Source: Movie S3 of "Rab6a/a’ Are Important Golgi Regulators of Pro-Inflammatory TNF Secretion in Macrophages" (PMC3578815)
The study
The authors use the mouse macrophage cell line RAW 264.7 to ask whether Rab6, a small GTPase of the Golgi complex, has a role in Golgi organisation and in the transport and secretion of the cytokine TNF. They compare it with p230, a golgin of the trans-Golgi network (TGN).

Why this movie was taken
It is the two-marker recording in cells not given the activator lipopolysaccharide (LPS). Cells transiently express Rab6a–GFP (green) and the GRIP domain of p230 fused to mCherry (red). There are three panels of the same field: two single channels in inverted grey (dark = more signal) and, on the right, the colour merge (yellow = both signals). The panels are unlabelled, so which grey panel is which marker is not certain. Widefield deconvolution microscope, 60× objective, 37°C. The caption gives 5 min at 0.5 s intervals, but the file has only 200 frames, so the real time per frame is uncertain. No clock or scale bar is visible.

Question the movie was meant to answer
How are the two proteins distributed over time, relative to each other, on the Golgi and on any membrane carriers that may leave it?

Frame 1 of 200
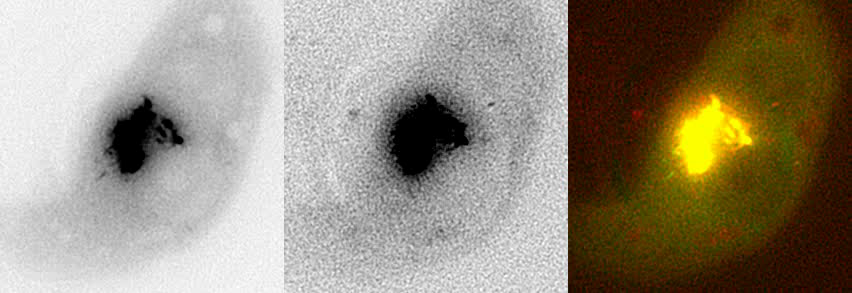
The Golgi complex of this unstimulated macrophage is one compact mass near the cell's concave edge, where Rab6a and the p230 GRIP domain are both concentrated. Rab6 is a GTPase that in other cells sits on Golgi/TGN membranes when GTP-bound and recruits motors and tethers, while its GDP form is held in the cytosol by GDI. The GRIP domain reports TGN membrane because it binds Arl1-GTP there. The TGN sorts cargo into tubules and vesicles. In activated macrophages these include TNF carriers, but without LPS this cell should show mainly baseline traffic.

The markers overlap across the main mass and a looser side lobe, where Rab6a resolves separate strands, probably cisternae or tubules at the ribbon's edge. Display saturation hides any cis-to-trans offset inside the mass. Rab6a also gives a diffuse haze through the cytoplasm, consistent with a soluble pool plus out-of-focus light.

Matching the merge to the single channels suggests Rab6a is the first panel and p230 the second. Outside the Golgi, a faint thin streak carries mostly Rab6a, while a short rod beyond the side lobe carries mainly p230. These may be separate carriers, but one frame cannot show whether they left the Golgi or are moving. The recording will test whether departing membranes carry both proteins or only one.

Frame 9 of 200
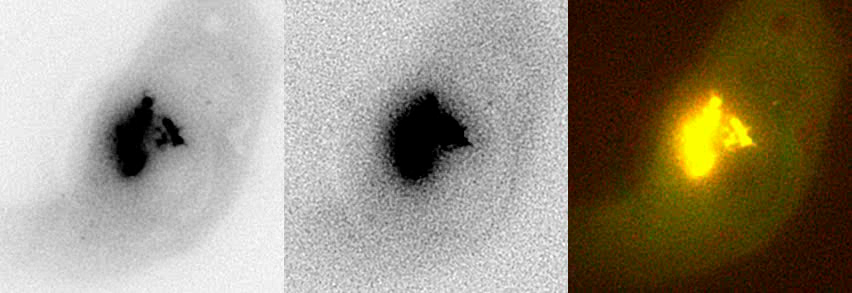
The TGN briefly pushes out a thin tubule from the pointed tip of the main Golgi mass. It grows over frames 2 to 7, then is lost in a single frame, leaving a stub. Both markers are on it: the p230 GRIP domain marks the base, and Rab6a forms a denser end slightly farther out, although channels recorded one after the other could also produce that offset. Such tubules are usually drawn along microtubules by motors, and Rab6 can recruit kinesin and dynein. No detached carrier is seen leaving and focus may have shifted at frame 8, so retraction, scission or a move out of focus all remain possible.

The side lobe's strands also shift and draw into a more angular cluster, as expected of a mobile ribbon edge, while the main mass holds its place. The Rab6a streak from the start is gone, and small Rab6a puncta come and go beside the concave flank. The p230 rod barely moves. Its p230 signal weakens while Rab6a on it becomes clear by frames 8 and 9, so it carries both proteins and is not simply being lost. For now it behaves as a parked carrier.

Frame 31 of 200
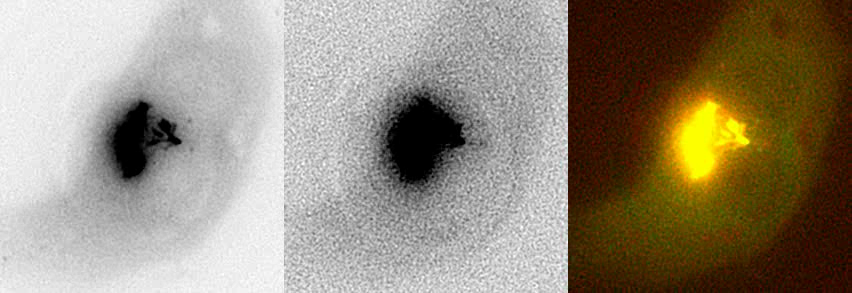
A membrane carrier returns to the TGN. The rod parked beyond the side lobe, now carrying both Rab6a and the p230 GRIP domain, stays put until frame 13, then travels inward over frames 14 to 16. It ends beside the lobe's outer corner, where a p230 spot lies at frame 16 and only a faint Rab6a-positive spot adjoins the corner at 17. Docking or fusion is likely but not resolved. In other cells golgin-245, another name for p230, captures carriers arriving from endosomes (PMC11093223); where this rod came from is unknown. A fast inward run after a pause fits a minus-end motor such as dynein.

Traffic also goes outward. Rab6a specks without clear p230 step away from beyond the main mass's tip over frames 13 to 19, and at frames 30 and 31 a Rab6a bead on the side lobe's flank comes free and moves off.

The main mass stays put. The lobe's angular cluster opens into a looser, branched network with small gaps, as expected if tubules or cisternal rims are being pulled and rejoined, probably by motors on microtubules.

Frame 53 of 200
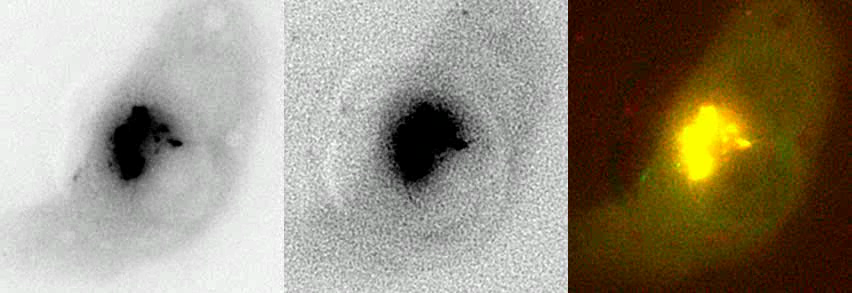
The Golgi releases Rab6a carriers from two edges. At frame 40 a short Rab6a process stands out from the concave flank of the main mass. By 41 and 42 it is a free rod, which lingers nearby until about frame 49, then stretches and runs along the concave cell edge through frame 53. On the other side, a Rab6a bead hugs the side lobe's flank at frames 37 to 39, comes away at 40 and creeps outward until 49. Neither shows p230 above noise. Another carrier, already free of the lobe, moves farther out by frames 33 to 35 and shows p230 clearly only at 34. Short pauses between runs fit motor-driven transport, though motors are unlabelled.

Meanwhile the side lobe shifts from a mesh of strands toward swellings joined by thin necks, with a rounded knob and the pointed outer corner standing out by frames 42 to 49. Membrane is probably being redistributed by local fusion or tension. The main mass keeps its position. The last frame's lumpier outline coincides with a focus change, so it need not mean fragmentation. A thin p230 spur at the base of the main mass, seen only in that frame, may be a separate tubule.

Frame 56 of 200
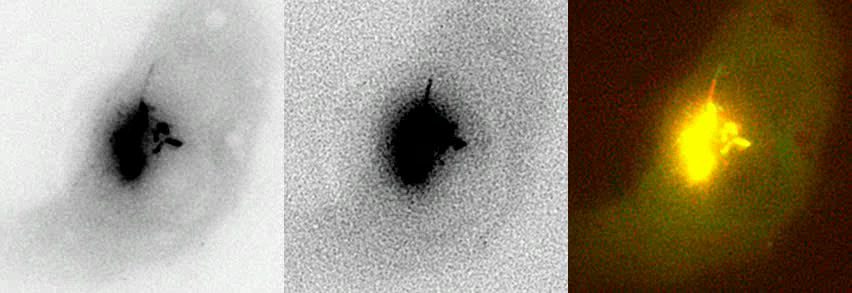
The TGN sends out a new tubule from the tip of the main mass, the region that produced the brief one near the start, which suggests a favoured site, perhaps where a microtubule track meets the membrane. It is barely hinted at in frame 54, clear in 55 and longer in 56, still attached. The p230 GRIP domain is strong along the basal part and ends abruptly, while Rab6a continues faintly beyond it. That gap looks larger than one frame's growth, so a delay between channels is now a weaker explanation. The membrane may be sorting into a p230-rich base and a Rab6a-rich leading end, though weak distal p230 could be lost in noise.

The Rab6a speck shifts along the concave edge by frame 54, then disappears, supporting a moving carrier without showing fusion. The side lobe's lower bead joins its pointed corner, probably by a short tubule, though sharper focus contributes. The basal p230 spur does not persist.

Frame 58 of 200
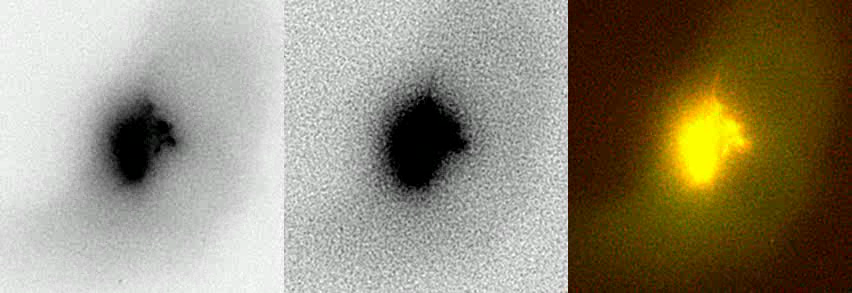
The TGN tubule is still growing from the tip of the main mass at frame 57, and its p230-positive part advances more than its faint Rab6a end, so the gap between them narrows slightly. p230 may be spreading along membrane already drawn out, or the tubule may be sliding outward as a unit. Rab6a is now clearest in the distal segment and weak along the p230-rich stretch, which strengthens the case for separate domains on one tubule. The weak Rab6a stretch could be an early constriction, but p230 runs through it, so nothing shows that the Rab6a end has detached.

At frame 57 the side lobe's lower bead parts from the pointed corner, suggesting that their link was thin and short-lived.

By frame 58 the whole cell is defocused. p230 still faintly marks the tubule to about the same reach, so the loss of Rab6a there and the lobe's apparent merging are not evidence of scission, retraction or fusion.

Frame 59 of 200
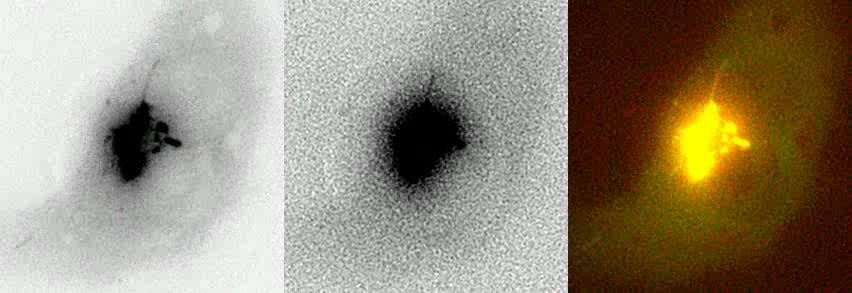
The TGN tubule survived the defocus: with focus restored, Rab6a traces it from the tip of the main mass to a gently curved end, so it is still attached or nearly so. The p230 GRIP domain again covers the basal part, reaching about as far as before, while the distal segment carries mainly Rab6a. This separation, now seen on both sides of the blur, favours lasting domains on one membrane, perhaps because Arl1, which holds p230, stays nearer the TGN. Rab6a thins along the shaft without a clear break, so a constriction is possible but scission is not shown.

The side lobe is not one merged mass: Rab6a resolves a rounded knob, smaller beads and an outward-pointing rod where the pointed corner was. p230 still marks that corner. The rod may be a tubule being pulled out, although faint necks could still link these pieces.

Rab6a also marks small puncta beside the main mass and a thin streak far out in the cell, a possible carrier of unknown origin.

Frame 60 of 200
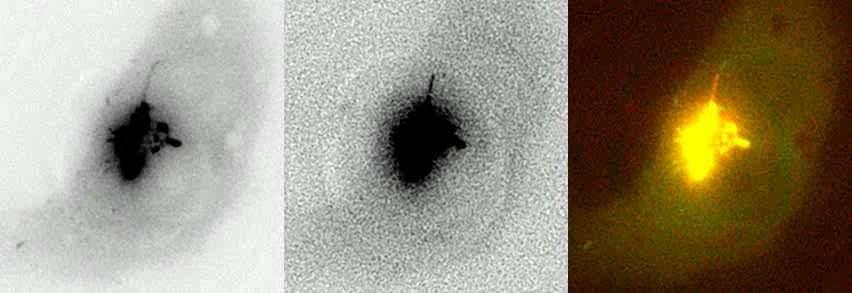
The TGN tubule holds its reach while its membrane domains stay in place. The p230 GRIP domain stops at almost the same point as in the previous frame, and Rab6a continues beyond it into the faint, curved distal end. This stationary boundary argues against p230 steadily spreading outward or the whole tubule sliding at this moment, and supports a p230-rich base with a Rab6a-rich leading segment. The stronger p230 line probably reflects sharper focus, since the Golgi outline sharpens too, so it need not mean new recruitment. p230 narrows and pales where the tubule meets the Golgi tip, which could be a neck, but scission is not shown.

At the side lobe, p230 now fills a blunt outer knob where Rab6a shows the rod, so this projection carries both proteins.

Far out in the cell, the thin Rab6a streak becomes a shorter, denser body without clear p230. A tubular carrier may be shortening or tilting, or a fast one may have slowed and blurred less.

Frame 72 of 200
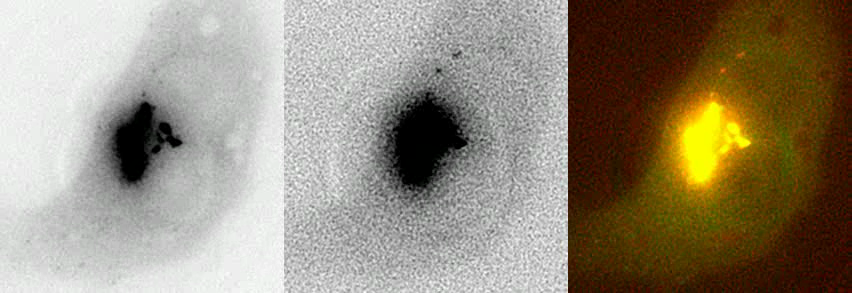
The TGN releases the long tubule as separate membrane pieces. The tubule stays attached through frame 64. At frame 65 a gap opens behind the p230-rich segment, and through frame 67 that segment slides and stretches outward along the tubule's own path while Rab6a extends ahead of it in a long, faint curve. By frame 68 the p230 segment has snapped into a nearer dot and a farther short rod. This is strong evidence for scission, first near the neck and then along the shaft, perhaps by motor pulling on a constricted membrane. A faint link carrying little of either marker cannot be excluded.

The leading Rab6a curve persists to about frame 69, gathers into a bright bead just ahead of the p230 rod at frame 70, then fades, so it may have moved on or left focus. The nearer dot becomes clearly positive for Rab6a as well as p230, so p230 is not confined to membrane that stays at the TGN. Both pieces hold still from frame 68 through 72: release is quick, but onward transport is not. A small knob remains at the Golgi tip. The side lobe only rearranges its beads, keeping its p230-positive outer knob.

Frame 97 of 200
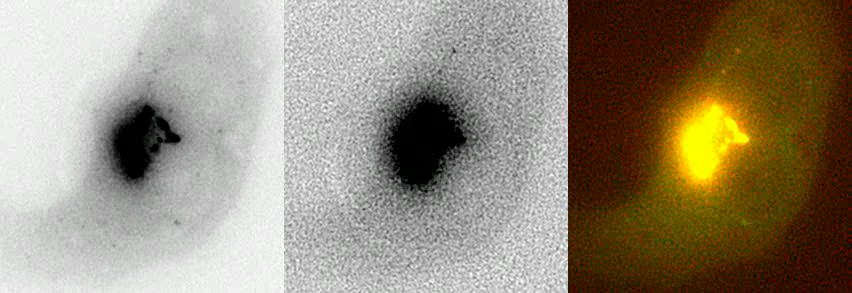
The Golgi sends out a Rab6a carrier whose departure can be followed. A Rab6a bead comes off the base of the main mass at about frames 86 to 88, lengthens to a rod at 89 and a thin tubule at 90, and at 91 its front pulls away. The front runs outward and parks by about frame 93, while the rear dot stays behind until 93. No steady p230 is seen, so this is a mainly Rab6a carrier that divides as it is stretched, as expected if a motor pulls one end. A second Rab6a bead leaves the side lobe's outer corner at frames 79 to 82 and parks well outside it by about 85. Traffic is probably two-way: another Rab6a speck approaches the lobe from outside at frames 78 to 81.

The p230 pieces from the long tubule stay almost where they were. The farther rod becomes a compact spot, and both carry Rab6a as well, so scission has not yet led to export. They may lack an engaged motor or be tethered.

Rab6a also shows the side lobe's beads joining into a thicker strand ending at the pointed corner from about frame 85, so fusion or tubule shortening is plausible, though it could be overlap in projection.

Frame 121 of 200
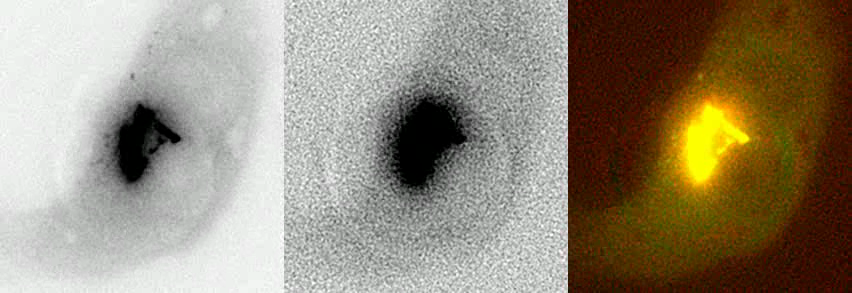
A released piece of TGN membrane starts moving again. The farther p230 spot from the long tubule sits still through frame 98, then moves outward at 99 and 100 with Rab6a and the p230 GRIP domain together, and can be followed deeper into the upper arm of the cell to about frame 104. A parked TGN fragment can therefore resume transport, probably by engaging a motor or losing a tether. A Rab6a speck without clear p230 moves out beside it. The nearer piece stays parked: p230 is lost there by about frame 100, but Rab6a still marks it to about 112, so its loss of p230 signal is not departure.

The tip of the main mass also buds. A Rab6a bump at frame 115 separates at 116 and runs outward to 118, then pauses, with at most a trace of p230.

The side lobe is pulled into a tauter frame. Its kinked Rab6a strand straightens by frame 105 and from about 109 runs as a bar from near the Golgi tip to the pointed corner, where p230 persists. Motor tension or alignment along a microtubule could do this. The upper gap may have closed by fusion, though overlap is possible. Lower beads form a second arm around an open gap. The outlying basal Rab6a speck stays put, then fades by 109.

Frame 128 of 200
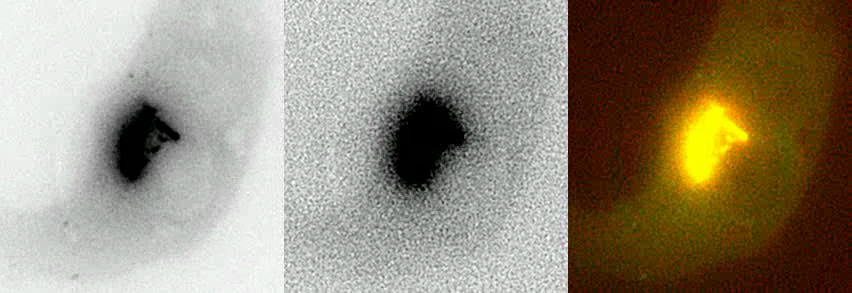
The Golgi keeps its architecture while Rab6a-marked membranes populate the cytoplasm on its basal side. The bar from near the Golgi tip to the pointed corner holds its length and angle throughout, and the lower beads still border the open gap. This looks like a stable ribbon arm or a tubule under steady tension rather than a carrier about to leave. The main mass's smoother outline in the last frame is probably defocus.

From about frame 125, Rab6a specks appear in the lower part of the cell. The one nearer the cell edge creeps outward between frames 126 and 128, while the other mostly jitters in place. Another speck lies just off the Golgi's base at frame 126, is slightly farther away at 127, then is lost. It may be a departing carrier, but no budding is seen. None carries clear p230, which supports mainly Rab6a carriers within the limits of p230's noise.

The Rab6a speck that left the Golgi tip stays parked beyond it through frame 128, so its run was short and ended in a long pause.

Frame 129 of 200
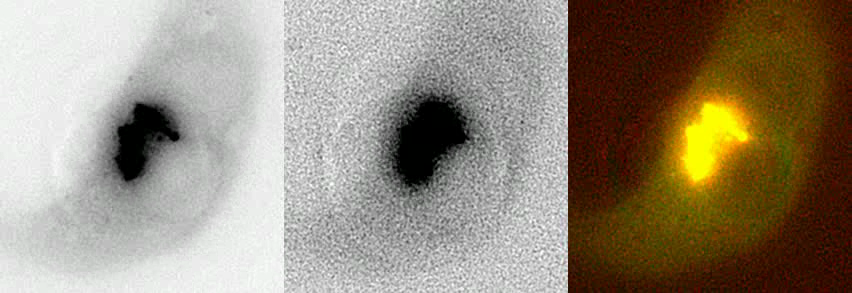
The Golgi probably has not been rebuilt in this single frame. A different depth of the same ribbon seems to have come into view. Rab6a now shows the main mass as two joined blocks with a notch on the side facing the concave cell edge, and the side lobe's bar looks thicker. The cell outline and cytoplasmic haze change at the same moment, as expected from a focus jump or a gap in the recording. A faint ring centred on the Golgi extends beyond the cell edge, so it is probably optical rather than a nuclear envelope or vacuole.

The bar and its p230-positive corner persist, with a rounded tip, supporting a stable arm that extends through some depth. The notch suggests the apparently solid mass contains linked stacks, but fragmentation is not shown. The lower beads merge into the glow around a partly filled gap, and the basal Rab6a specks disappear. Neither change is evidence of fusion or carrier arrival.

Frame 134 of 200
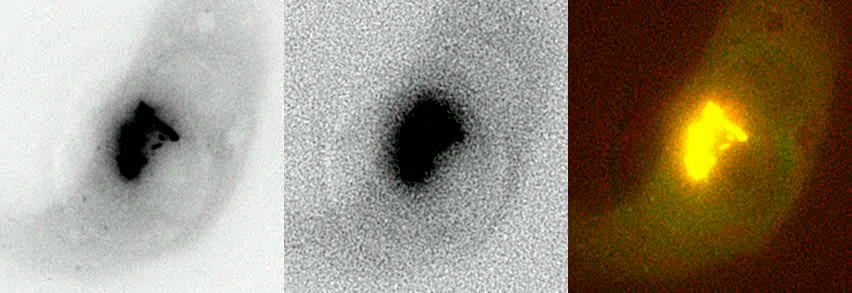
The Golgi keeps the ribbon architecture it had before the focus jump, which supports reading that jump as optical rather than as a rebuild. As Rab6a detail returns over frames 130 to 132, the straight bar again runs from near the Golgi tip to the pointed corner, and separate beads reappear along the lower side of the gap. The lower arm had therefore not fused into the main mass. The notch between the two blocks softens, so it remains weak evidence for linked stacks.

The p230 GRIP domain still fills the main mass and reaches the corner, but its saturated, blurred signal hides the gap. A p230-rich fringe outside the bar could be TGN membrane, though defocus or a focal offset between channels is as likely.

Rab6a specks are visible again in the basal cytoplasm without clear p230. Two can be followed: one sits still at frames 130 and 131, then shifts a little toward the Golgi by 133, and another, seen from 132, stays nearly in place, so neither is making a long run. The Rab6a speck beyond the Golgi tip, parked there since before the jump, is still present to frame 132 and then fades. No new tubule or budding is seen.

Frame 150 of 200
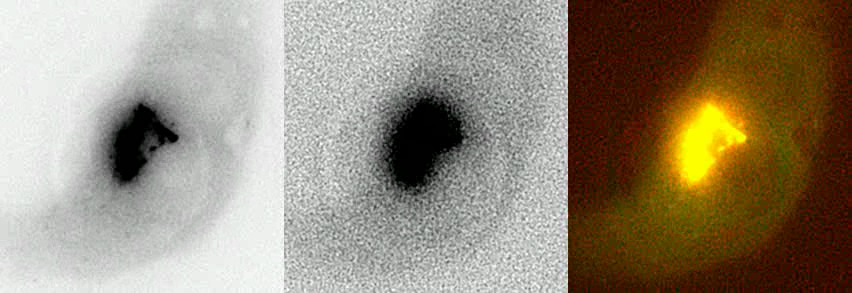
The Golgi briefly projects a thin process from the flank of the main mass facing the concave cell edge, a different site from the tip that made the earlier tubules. Rab6a shows it rising as a bump by frame 140, bending outward as a hooked process at 141 and standing out short and forked at 142; it is gone at 143. That is fast enough for a motor-pulled tubule that is retracted or released, but no detached piece can be followed away. p230's broad glow hides whether the TGN marker enters it. Exit sites are therefore probably not limited to the tip.

The side lobe's bar and p230-positive corner hold steady, while the lower arm changes from a short rod with separate beads to a finer beaded chain between the corner and the main mass, bordering the gap. Slow membrane redistribution along a thin tubule is plausible, though focus also varies.

Rab6a specks without clear p230 sit in the basal cytoplasm, one of them nearly still from about frame 138 to 145, so they look parked rather than in transit.

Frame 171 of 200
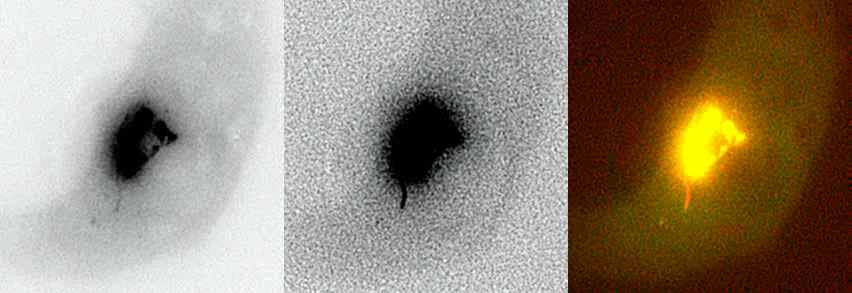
The TGN grows a tubule from the base of the main mass and releases its Rab6a front. At frame 160 Rab6a alone draws out a thin thread ending in a dense bead, from the part of the Golgi that showed a brief p230 spur at frame 53. The p230 GRIP domain enters the base at 161 and advances along the thread to 163, without reaching the end. At frames 164 and 165 the leading bead separates just beyond the p230 end and then drifts sideways through 171, with no clear p230 for most of its path. The remaining tubule carries both markers to nearly the same end and then bends without lengthening. A carrier has thus been cut off near the domain boundary, leaving the p230 membrane attached. The Rab6a thread preceding p230 argues that Rab6a membrane leads, perhaps because Rab6 recruits the motor.

The upper tip does something similar. A Rab6a spike rises at frames 153 to 156, is a free rod by 157, and runs outward into the upper arm by 163, without convincing p230. The concave flank also projects a process at frames 155 to 157, which shrinks to a bead beside it.

By frame 171 the side lobe's bar is notched into knobs, so that arm is less stable than it had looked.

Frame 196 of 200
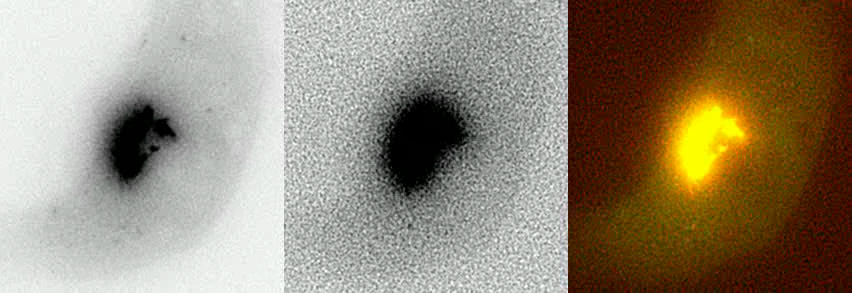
The TGN draws its basal tubule back while releasing a small side piece. The p230-marked shaft stays attached and lengthens only slightly to about frame 184, so the stall was prolonged. It then shortens step by step to a stub by 193 and is nearly gone by 196, as expected of retraction rather than one cut. A second p230 prong appears beside it at frames 188 to 190. At 191 a separate p230 spot lies beyond, roughly in line with that prong, and it stays there to 196. The prong was probably pinched off as the shaft returned, although a spot coming into focus is possible. Unlike the first long tubule, most of this p230 membrane goes back to the Golgi.

Rab6a carriers without steady p230 keep leaving elsewhere. A rod at the tip at frame 177 runs through the upper arm by 183. A bead leaves the side lobe's flank at 187 and 188 and moves outward to about 192. A thin streak on the same flank at 191 and 192 becomes a free rod at 193, which parks farther out by 194. The tip and side lobe are therefore active exit sites.

The side lobe's bar consolidates into a shorter wedge, still notched off from the main mass, while one lower bead persists.

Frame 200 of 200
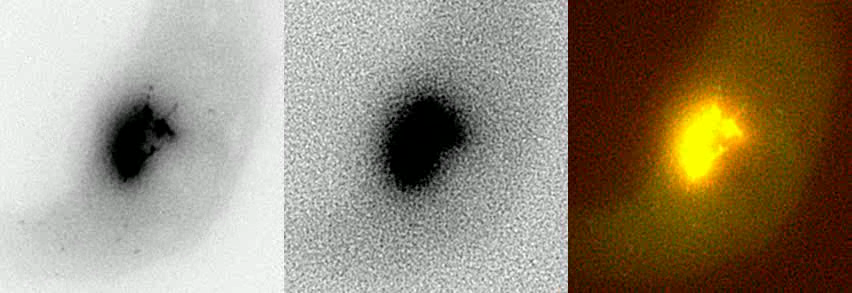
The Golgi is still putting out Rab6a-marked membrane as the recording ends. From frame 197 Rab6a shows a thin spike at the tip of the main mass and another on the side lobe's wedge. The tip spike lengthens at 198, becomes beaded at 199, and by 200 a dot lies beyond the tip with a smaller bead between. The process on the wedge likewise becomes a short rod that looks separate from it. Two carriers are probably pinching off, though a faint link would be hard to see. p230's broad glow shows no matching projection, but could hide one. The tip is thus active again, supporting a recurrent exit site.

At the base, the p230 stub merges into a blunt outline and the remaining p230 spot weakens after frame 197 without visible transport. Rab6a specks persist in the basal cytoplasm without clear p230.

Overall, this unstimulated cell keeps both proteins on one Golgi. Tubules can carry both in partly separate domains, some released membrane carries both, and most small peripheral carriers appear mainly Rab6a-positive. Their cargo and destination remain unknown.

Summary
Rab6a, a GTPase that helps recruit motors and tethers in other cells, and the p230 GRIP domain, which binds Arl1 on the TGN, shared one compact Golgi throughout (frames 1–200; about 100 s at 0.5 s per frame, or 5 min if the file spans the captioned duration). The main mass held its place while the side lobe turned from strands into beads, then a bar (about frame 109), then a notched wedge (frame 196).

The TGN extended a brief tubule at frames 2–7 and a long one from the same tip from frames 54–56, with p230 at its base and Rab6a reaching farther. At frames 65–68 its p230-rich part separated and broke in two. Both pieces parked; the farther one then moved outward at frames 99–104 carrying both markers. A basal tubule grew at frames 160–163, lost its Rab6a front at 164–165, stalled, and shortened by 193, probably releasing a small p230 piece. Mainly Rab6a carriers left the tip, side lobe, base and concave flank repeatedly (for example frames 40, 86–92, 115–118, 156–163, 177–183 and 187–194). Traffic also ran inward: a rod with both markers reached the side lobe at frames 14–16. Microtubule motors probably supplied the force, but neither they nor microtubules were labelled.

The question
The movie answers much of it for this cell. Both proteins overlap on the Golgi throughout, though saturation hides any finer offset within it. Tubules carry both in partly separate domains, with a p230-rich shaft and a Rab6a-rich front (frames 55–64 and 161–164). Two kinds of carrier appear: most small ones show Rab6a without steady p230, several of them seen leaving the Golgi, and a minority carry both (frames 8–16 and 68–104). p230's noise could hide weak signal. Defocus, uncertain timing and inferred panel identity limit tracking. The companion p230-only recording also shows a p230 tubule detaching and parking as a dot, so such release is not peculiar to this cell. The LPS recording shows several longer p230 tubules at once, but one cell each, without labelled TNF, cannot show cargo, secretion or an effect of LPS.

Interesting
1. On the basal tubule Rab6a led, p230 followed, and the Rab6a front came off just beyond the p230 end (frames 160–165). Scission near a domain boundary would sort the two proteins into different carriers. Fairly sure of the sequence, unsure of the mechanism. Simultaneous two-channel imaging, plus Arl1 labelling or depletion, would test this.

2. The tip projected or budded repeatedly (frames 2–7, 54–56, 115, 153–157, 177 and 197–200), and the side lobe, base and concave flank more than once. In HeLa cells RAB6 vesicles leave at a few fission hotspots, mostly at Golgi extremities, that depend on myosin II and KIF20A (PMC5665954). This macrophage may use similar sites. Fairly sure of the recurrence, unsure of the cause. Live microtubule labelling, with exits mapped in many cells under KIF20A or myosin II inhibition, would help.

3. The farther p230 piece stayed parked for about 30 frames, then moved off with Rab6a, while its sister stayed and the basal tubule mostly retracted. Scission and export may be separate steps, with motor engagement or untethering deciding the second. Moderately sure of the movement, since the spot is small and p230 noisy. Fast volumetric imaging with labelled cargo and motors would test this.

